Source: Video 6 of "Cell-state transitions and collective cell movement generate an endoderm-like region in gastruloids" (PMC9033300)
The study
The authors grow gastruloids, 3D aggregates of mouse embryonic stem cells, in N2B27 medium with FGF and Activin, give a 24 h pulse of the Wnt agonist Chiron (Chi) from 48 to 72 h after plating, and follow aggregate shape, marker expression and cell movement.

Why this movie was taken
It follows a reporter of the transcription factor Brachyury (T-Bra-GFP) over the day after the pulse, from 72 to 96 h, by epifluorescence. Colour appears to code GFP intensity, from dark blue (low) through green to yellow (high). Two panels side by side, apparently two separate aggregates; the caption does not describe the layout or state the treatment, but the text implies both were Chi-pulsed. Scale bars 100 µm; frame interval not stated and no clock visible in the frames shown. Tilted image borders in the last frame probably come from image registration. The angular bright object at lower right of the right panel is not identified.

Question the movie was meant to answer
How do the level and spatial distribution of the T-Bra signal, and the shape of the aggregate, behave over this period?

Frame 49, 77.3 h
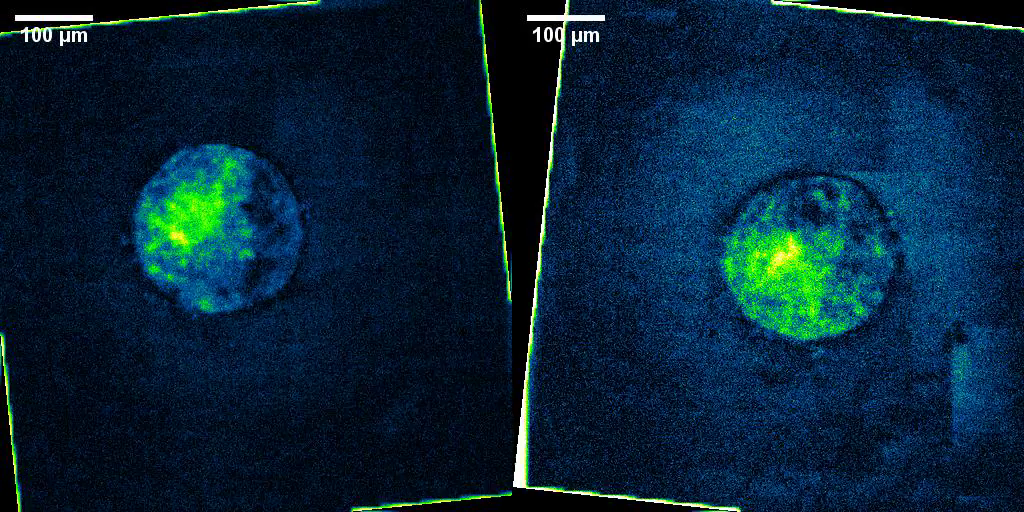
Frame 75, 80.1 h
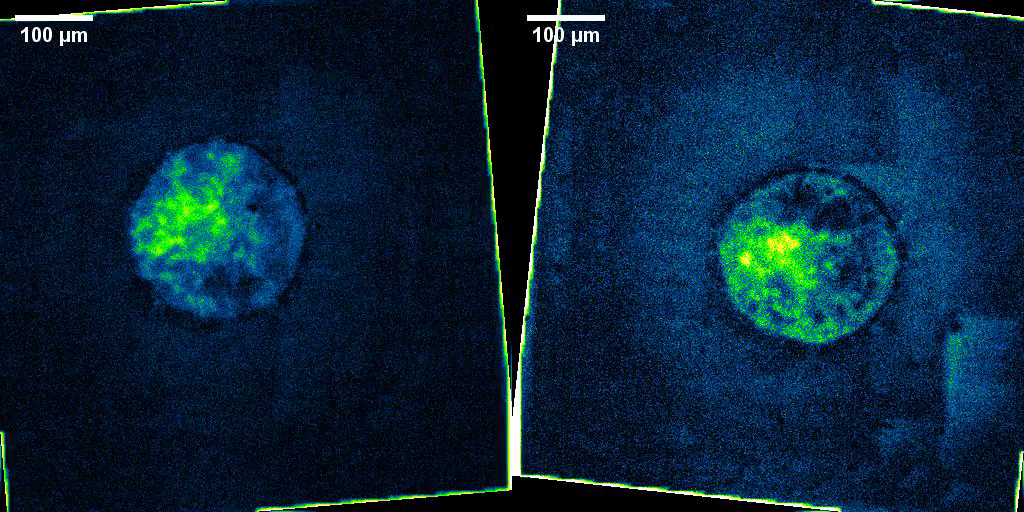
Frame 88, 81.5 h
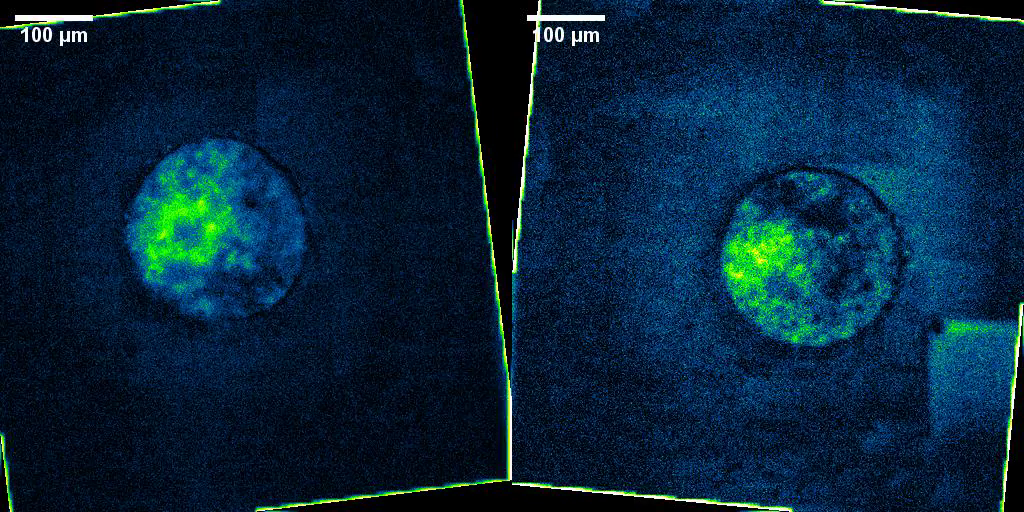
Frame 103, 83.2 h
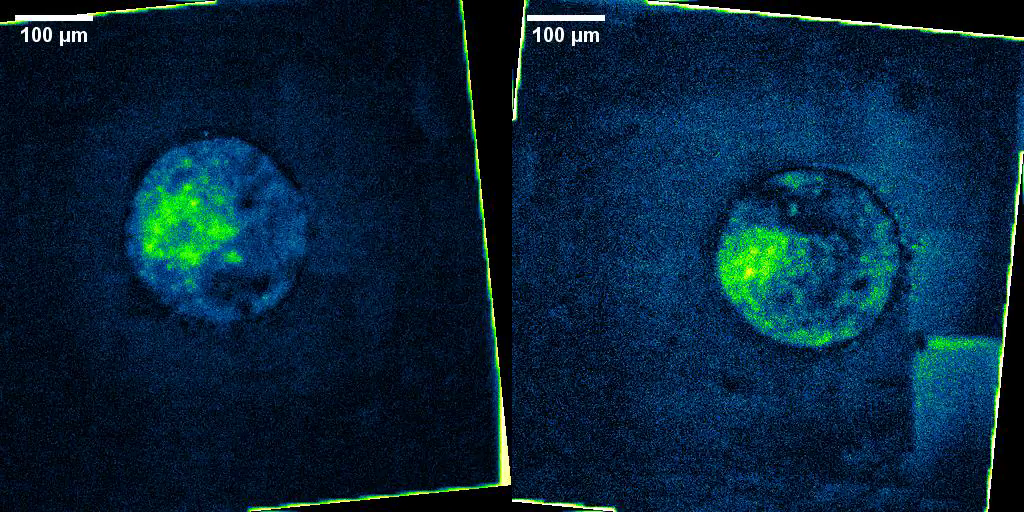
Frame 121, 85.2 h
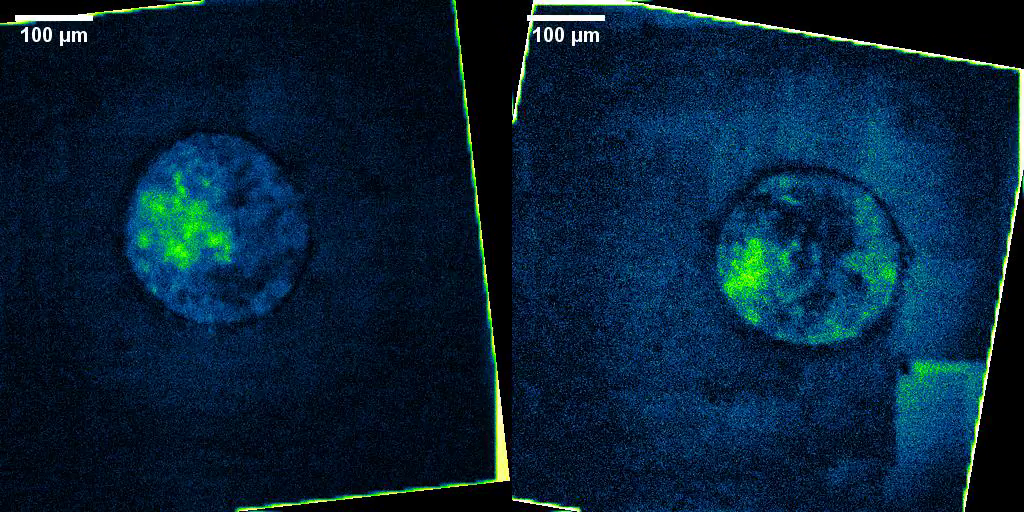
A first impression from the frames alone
The T-Bra-low cap appears to become an enclosed low core with weakly T-Bra-positive cells around it. At about 75.4 h the low cells form a cap that reaches the surface beside the strong half. By about 85.7 to 88.4 h the darkest region is a rounded interior patch, with weakly positive signal along much of the neighbouring margin. The notes treat the cap, the rim and the merged low region as separate events. Together they could be one process, in which T-Bra-low cells stay cohesive and are surrounded by T-Bra-positive or recently positive cells. Differential adhesion, for example an E-cadherin-rich low island, can produce this kind of envelopment in other aggregates. A roll that turns the cap toward or away from the objective would also make a marginal region look interior.

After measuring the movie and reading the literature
Dark patch shifts inward; wrapping not shown
In one of two filmed mouse gastruloids, a patch with little Brachyury reporter signal near the edge is later a dark patch inside a brighter rim; much of it seems to be the same patch displaced inward while the whole aggregate dims, but wrapping by Brachyury-positive cells is not shown.

The deciding test, 3D stacks with a nuclear marker and E-cadherin, does not exist for this aggregate. All statements below concern one section of one aggregate, 1 of 2 filmed.

After the Wnt pulse, gastruloids lose Brachyury over a day and keep it longest at one pole. The first reader saw, in the right-hand aggregate, a Brachyury-low cap become a low core with a weakly positive rim, and proposed that cohesive low cells were surrounded.

The change of pattern is real. The darkest 15% of the section leaves the outer 14 px (about 0.24-0.37 to zero) and its depth goes from 0.23-0.30 to about 0.55 of the radius. The starting point is overstated: only 8-13% of the perimeter was dark early on, and the rim over the cap hardly changes, 175 to 183, close to the surrounding medium.

Is the core the old cap? Partly, it seems. Traced backward, 165 of 203 reliable core tracers begin in the dimmest 30% of the earlier section. Fading in place with no motion would make the same tracking report 60-65%, so some inward displacement is likely. But only 1 of 203 (5 of 118 with a smaller window) begin at the surface. Forward tracing disagrees: 25 of 106 low tracers reach the core and the low set gets shallower. Fading is also present: the section dims from 267 to 181, although relative dark area grows only from 8.0% to 13.8%.

Is it wrapped? Not shown. Rim and deeper structures over the cap drift together toward the pole, without a clear sweep of one over the other. A roll could give the same shift and is not excluded. Brachyury-negative control aggregates also look darker inside than at the rim, which may supply the faint upper rim but not the brighter right and lower rims.

Elsewhere it does not repeat. In Video 12, low cells are first interior and later form a surface cap. The left aggregate has no comparable rim on its low side.

The source paper reports the decay, plots Brachyury-only cells at the periphery at 72 h, shows one stained 90 h section with a Brachyury ring and dim interior, and draws Brachyury-positive cells around E-cadherin islands bound for the tip. What remains new is the edge-to-inside order in one aggregate. I give displacement of mostly subsurface low tissue plus fading 50%, roll or focus 18%, fading alone 13%, adhesive envelopment 12%.

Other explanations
(a) Cohesive cap wrapped by T-Bra-positive cells through adhesion (first reader): about 12%. FOR: core mostly traces to old low tissue; relative rim rises; notches fill; faint patch moves along the top margin. AGAINST: almost no core tracers start at the surface; absolute rim over the cap hardly changes; rim (4-14 px) and deeper (26-40 px) structures over the cap drift the same way at frames 60-130, with no clear sweep of rim over core at 3 deg/h resolution; Video 12 goes the other way.
(b) Roll or focus change: about 18%. FOR: registration cannot remove out-of-plane roll; upper structures at all depths drift together, and inward displacement is also what a roll would give. AGAINST: bottom does not move in the matching direction (0 to -3 deg/h); pole stays put. Not excluded.
(c) Fading in place alone: about 13%. FOR: 27% same-place overlap and deep dimming. AGAINST: a check against a check.
(d) Optical shadow alone: about 5%. FOR: T-Bra-negative control aggregates (n = 32, Video 2, frame 60) go from 0.74 of medium at the rim to 0.48 inside and darken with time; the top rim is only as bright as medium, and rim deficits in controls range down to 0. AGAINST: right and bottom rims exceed medium; left aggregate lacks the rim; Video 3 dark side is nearly flat to its edge.
(e) Peripheral backflow as in the paper: about 2%. FOR: one optical-flow estimate shows it at the rim. AGAINST: angular correlation and the visible patch show motion toward the pole at the top.

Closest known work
PMC9033300 (source, opened) is nearest: same decay, peripheral T-Bra, and T-Bra+ cells around low islands; differs because those islands are E-cad+ and go to the tip, while this dark region lies away from the T-Bra pole. Left as new: only the order edge-to-inside in one aggregate.
PMC12621816 (opened, passages): peripheral streak-like cells around a pluripotent core, turned into an axis; model finds adhesion alone insufficient. Opposite order (radial to axial).
PMC11607688 (opened, passages): aggregate-wide gain and loss of T with motile T+ cells, so fading and movement together are already reported; cites Suppinger 2023 for a Sox2+ core with T+ periphery (not found, not read).
PMC5702072 (opened, passages): T/Bra::GFP polarization; no cap-to-core event in those passages.
PMC10866519 (search result only): differential adhesion and crawling in elongation.

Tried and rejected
My first reading, mainly fading in place, was lowered after backward tracing exceeded the no-motion simulation, and after the 4.5-fold area growth shrank to 1.7-fold when scaled to the section median. Optical-flow rim velocities conflict with angular correlation, which passed a shift test; not used. Medium-normalised rim deficits are unstable when medium and core are close. A check returned nothing (likely timed out). Video 3 segmentation failed at frame 84; Video 12's mask is fragmented before about 82 h.

